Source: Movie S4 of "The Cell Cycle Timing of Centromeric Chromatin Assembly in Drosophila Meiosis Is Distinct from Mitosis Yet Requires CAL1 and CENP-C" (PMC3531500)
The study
The authors use fixed and live imaging with genetics to ask when the centromeric histone CID (the fly CENP-A) is added to centromeres in Drosophila melanogaster tissues, in mitosis and in male and female meiosis.

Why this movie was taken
It is part of the live imaging of male meiosis and follows a cell in a larval testis through the first meiotic division. The testis was dissected into insulin-supplemented Schneider's medium and disrupted with a fine needle. The transgenic flies express GFP-CID (green, marks centromeres) and H2Av-RFP (red, marks chromatin); no RNAi or other treatment is mentioned. Single panel. Each time point was collected as 20-30 z sections 0.2 µm apart on a DeltaVision microscope and deconvolved; the movie is probably shown as a projection. Seven frames, 5 min apart, about 30 min in all; no clock is printed. Scale bar 15 µm.

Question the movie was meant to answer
How do the position and the amount of centromeric GFP-CID signal behave, relative to the chromatin, while the cell goes through the first meiotic division?

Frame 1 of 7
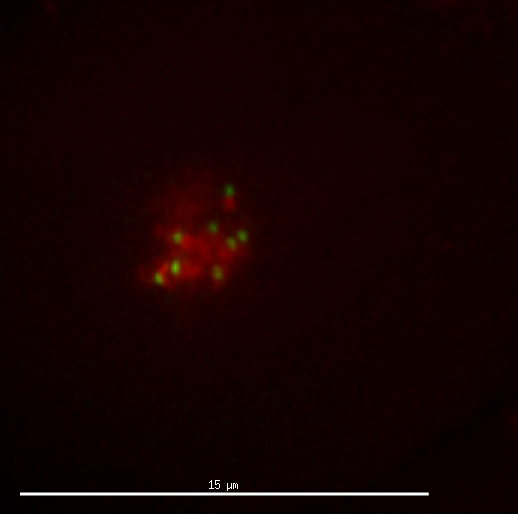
This is a primary spermatocyte from a larval testis, the large cell whose two meiotic divisions yield four haploid spermatids. GFP-CID, the CENP-A-type histone that marks centromeres and on which kinetochores assemble, sits within chromatin labelled by H2Av-RFP. Drosophila males have four homolog pairs and no crossing over; from other work, dedicated conjunction proteins hold the homologs together instead. In meiosis I the two sister centromeres of each homolog act as one unit, so homologs go to opposite poles while sisters stay together. CID is not simply renewed with the rest of chromatin at DNA replication, so the movie can test whether centromeric signal is gained, lost or held steady during this division.

The chromosomes have already condensed and gathered into one irregular cluster about 4.5 µm across, and homologs have not yet separated into two groups. I count eight CID foci, as expected if each homolog shows one fused sister-centromere pair. Most lie toward the edge of the chromatin, and one sits beyond a small, compact, H2Av-bright piece. That piece is probably part of a larger chromosome: in other work chromosome 3 carries prominent H2Av blobs beside its kinetochores, whereas the fourth and Y kinetochores carry almost none [PMC5957430]. One focus has almost twice the CID of a typical one, which would fit the Y, whose centromere holds about twofold more CID [PMC3531477], or two overlapping centromeres. The scene fits prometaphase or metaphase I, with centromeres probably pulled outward by spindle microtubules, which are unlabelled. One frame cannot show whether CID level is changing.

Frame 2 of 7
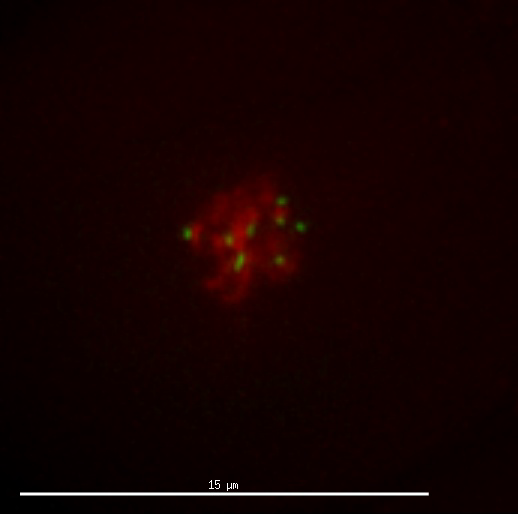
The spermatocyte is still before anaphase I: its homologs remain in one cluster, but the chromosomes have rearranged within it. That movement fits bivalents being pushed and pulled while their kinetochores capture and correct microtubule attachments, though the spindle is unlabelled and some of the change is the whole cluster shifting by about 1.8 µm, perhaps with rotation. Eight CID foci persist, so sister centromeres still appear to act as single units. One focus now sits at the outer tip of a chromatin arm, and another lies just beyond the chromatin on the opposite side, as if leading their chromosomes under poleward pull. Yet the outermost foci are still about 4 µm apart, so there is no net separation.

Two foci now flank the small H2Av-bright piece, about 0.7 µm apart. They could be homologous centromeres or neighbours from two different bivalents, which the movie cannot tell apart. The focus beyond the chromatin has almost no H2Av beside it, a better candidate for a fourth or Y chromosome. One inner focus is elongated and nearly twice as bright as the rest, through stretching, a CID-rich Y centromere or two overlapping centromeres. Summed CID is about a tenth lower than before, a small change that depth or bleaching could explain, so there is no clear gain or loss.

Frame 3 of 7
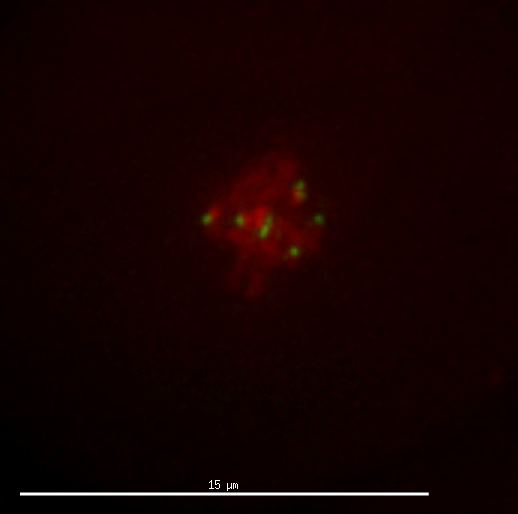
The spermatocyte is still before anaphase I, and its bivalents are still repositioning rather than separating. The whole cluster has drifted by about 1 µm, but the outermost CID foci remain about 4 µm apart, so the drift is not poleward segregation. Within the cluster, two pairs of centromeres have drawn together: the two by the small chromatin piece went from about 0.7 to 0.35 µm apart, and the elongated inner focus now nearly joins its neighbour, which was over 1 µm away before.

If either pair is homologous, such closing fits a bivalent losing tension or reorienting as attachments are corrected, as known in prometaphase I from other work. Neighbouring bivalents sliding past one another, or tilting toward the viewer, could also shorten the distances in projection. Metaphase bivalents should hold their centromeres steadily apart, so continued movement favours prometaphase.

About eight foci remain, so there is no sign of sister centromeres splitting. They are not equally bright: the elongated inner focus is still the strongest, as it was before. Summed CID is within about 5% of the last time point, giving no evidence of loading or loss over this interval.

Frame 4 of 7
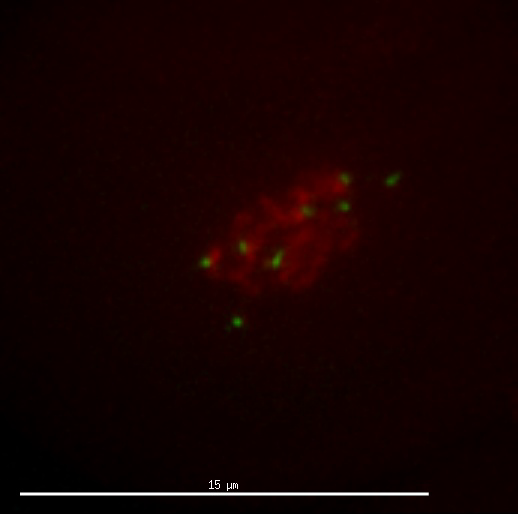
The spermatocyte has probably entered anaphase I, with homologs now moving to opposite poles. The eight CID foci sort into two sets of four, as expected if each daughter receives one homolog of every pair. The outermost foci of the two sets are now about 7.7 µm apart, up from 4 µm. The chromatin has lengthened from about 4.8 to 6 µm along the same axis but is still continuous, so chromosome arms probably trail between the sets, or some homologs have not fully parted.

One focus in each set runs ahead, lying 1.0 to 1.3 µm outside the chromatin with almost no H2Av signal beside it. These are probably the two tiny fourth chromosomes; in other work the fourth and Y kinetochores carry the least H2Av [PMC5957430], but these leaders have ordinary CID levels and form a matched pair. The brightest, elongated focus is instead on the inner side of its set, opposite the innermost focus of the other. These could be the CID-rich Y and its X partner, which tend to separate late [PMC5957430], though I cannot identify them with certainty.

Eight foci, not sixteen, indicate that sister centromeres still travel together. Summed CID is within about 5% of the last two time points, so it shows no gain or loss as segregation begins.

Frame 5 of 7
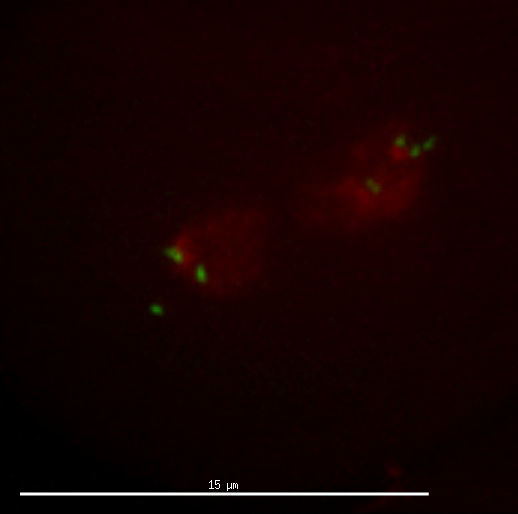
The homologs have now fully parted: late anaphase I has split the chromatin into two masses with a gap of more than 1 µm. The outermost CID foci are nearly 12 µm apart, up from about 7.5 µm, so the two sets separated at roughly 0.8 µm/min on average. Most centromeres sit at the poleward edges with H2Av-labelled arms trailing inward, as expected if kinetochores lead and the arms are dragged. Spindle elongation probably contributes, but is unlabelled.

In one set, two centromeres have nearly caught up with the early leader, probably as they converge on the pole, while a fourth lags within the chromatin. The other set shows three foci, one elongated and perhaps two overlapping centromeres. The lagging focus looks two-lobed across the division axis, possibly sister centromeres beginning to resolve while still travelling together.

H2Av is fainter and more diffuse, from early decondensation, focus or bleaching. CID foci remain distinct, with no clear loading or loss.

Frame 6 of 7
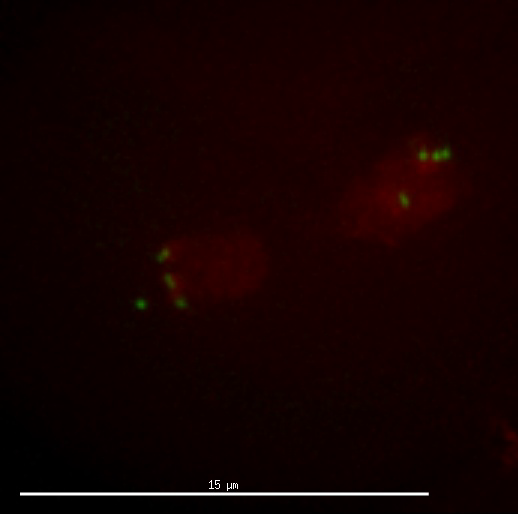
The spermatocyte is finishing anaphase I and moving into telophase I: segregation continues but has slowed sharply. The outermost CID foci reach about 12.4 µm apart, only 0.8 µm more than before (under 0.2 µm/min), while the chromatin gap widens to nearly 3 µm. The centromeres have probably almost reached the poles, and the trailing arms are being drawn in. The H2Av masses are becoming rounder and more uniform, consistent with decondensation, though the nuclear envelope is unlabelled.

Both sets now show four CID foci, supporting the idea that the elongated focus in frame 5 was two overlapping centromeres. In one set, three line the poleward edge and the leader, probably a fourth chromosome, remains about 1 µm outside visible chromatin. Two of those three are now two-lobed, with lobes under 0.3 µm apart. In the other set, three bunch at the poleward tip and the fourth stays inside the mass, changed from two lobes back to a single bar. Sister centromeres therefore seem to part and rejoin slightly rather than resolve for good. Such transient splitting is normal on leaving meiosis I: 28% of CID dots did so in control spermatocytes [PMC5957430].

The two sets change CID brightness in opposite directions, one dropping by about a third and the other rising by about a fifth. Coordinated loading or loss should affect both, so changes in depth and overlap are the likelier cause; the total is about a tenth lower.

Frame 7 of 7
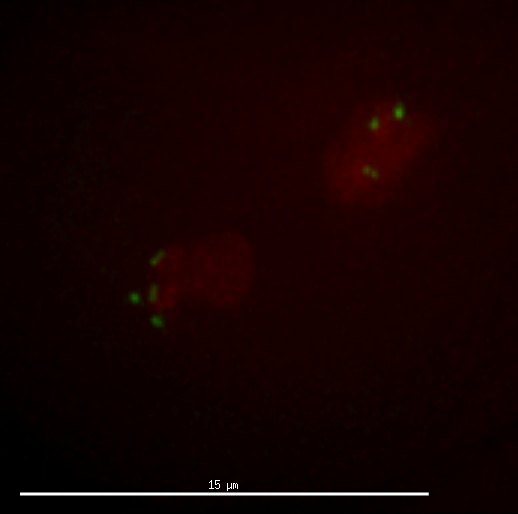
The spermatocyte is now in telophase I: poleward movement has ended, and the daughter chromosome sets are probably reorganising into nuclei. The outermost CID foci are about 12 µm apart, no farther than before, and the division axis has tilted by about 10°, perhaps as the cell turns. The chromatin gap still widens, to about 3.4 µm, as each H2Av mass draws in and stays evenly diffuse, one retaining a denser part beside its centromeres.

In one set, the inner CID bar is again two dots about 0.3 µm apart, as in frame 5. Since that spacing has not grown over 10 min, the sisters are probably only flexing around a persistent link, or turning in and out of view, rather than progressively separating. In the other set two foci are still two-lobed, at a similar spacing. Sisters must stay linked until anaphase II, and in other work they look like single dots again for most of interkinesis [PMC4847790]. Three bunched foci now appear as two, the brighter probably an overlap.

Summed CID is about an eighth lower than before, almost all in the set with the overlap, where one focus can hide another in projection. There is no rise, so no sign of loading during telophase I. Bleaching or a modest loss cannot be excluded.

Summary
In meiosis I, paired homologs must part while sister chromatids stay together, so the two sister centromeres of each homolog act as one unit. From 0 to 10 min, the spermatocyte's bivalents repositioned within one cluster. About eight CID foci, as expected for eight homologs, stayed within about 4 µm, fitting prometaphase I with attachments probably still being corrected. Anaphase I began between 10 and 15 min: the foci sorted four and four, 7.7 µm apart at their outermost, while chromatin still bridged the sets. By 20 min the homologs had fully parted and the outermost centromeres were nearly 12 µm apart, mostly leading their trailing arms, as expected if kinetochores transmit the spindle's pull. By 25 min they reached about 12.4 µm and movement had slowed sharply. At 30 min separation had stopped and H2Av was smoother and more diffuse, consistent with telophase I decondensation. The spindle, nuclear envelope and cytokinesis were not visible.

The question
The movie answers the position part clearly and the amount part only partly. CID foci lie in and around the chromatin cluster before anaphase (frames 1–3), divide into two sets of four as homologs part (frame 4), and then mostly occupy the poleward edge of each chromatin mass (frames 5–7), with one inner exception. CID remains distinct at centromeres throughout. Its summed signal never rises above its starting level: it falls about a tenth at first, holds within about 5% from 5 to 20 min, spanning anaphase onset, then falls by about a fifth by 30 min. The overall fall of about a third matches that of H2Av, and foci overlap, change depth and bleach, so it is weak evidence of real loss. A large gain is unlikely; a modest change cannot be excluded from one projected cell. In other work there is no net CID loading on exit from either male meiotic division [PMC3531477]; loading falls in prophase I and after meiosis II [PMC13317442], outside this movie.

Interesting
Sister centromeres seem to loosen without parting. One focus is two-lobed at 20 min, a bar at 25 min and two-lobed again at 30 min, always about 0.3 µm apart, while others in the opposite set become two-lobed from 25 min. This fits the transient splitting seen in 28% of CID dots on leaving meiosis I [PMC5957430], with cohesion retained; I am moderately confident. Faster imaging of CID with an outer-kinetochore marker and the cohesion protectors MEI-S332 or SOLO would test it.

One centromere in each set leads at anaphase onset with almost no visible chromatin; one still lies outside it at 30 min. These are probably fourth chromosomes, parting early or moving with less drag, although the Y kinetochore also carries little H2Av [PMC5957430]. Confidence is moderate for identity, low for mechanism. A fourth-chromosome label and faster imaging would help.

One centromere remains about 2 µm behind its set's leading foci. It faced the brightest focus across the division at anaphase onset, so the two could be X and the CID-rich Y [PMC3531477], which often separate late [PMC5957430]. Weaker attachment or a turning nucleus are alternatives; confidence is low. Labelled microtubules, chromosome-specific probes and three-dimensional tracking in many cells would distinguish these.

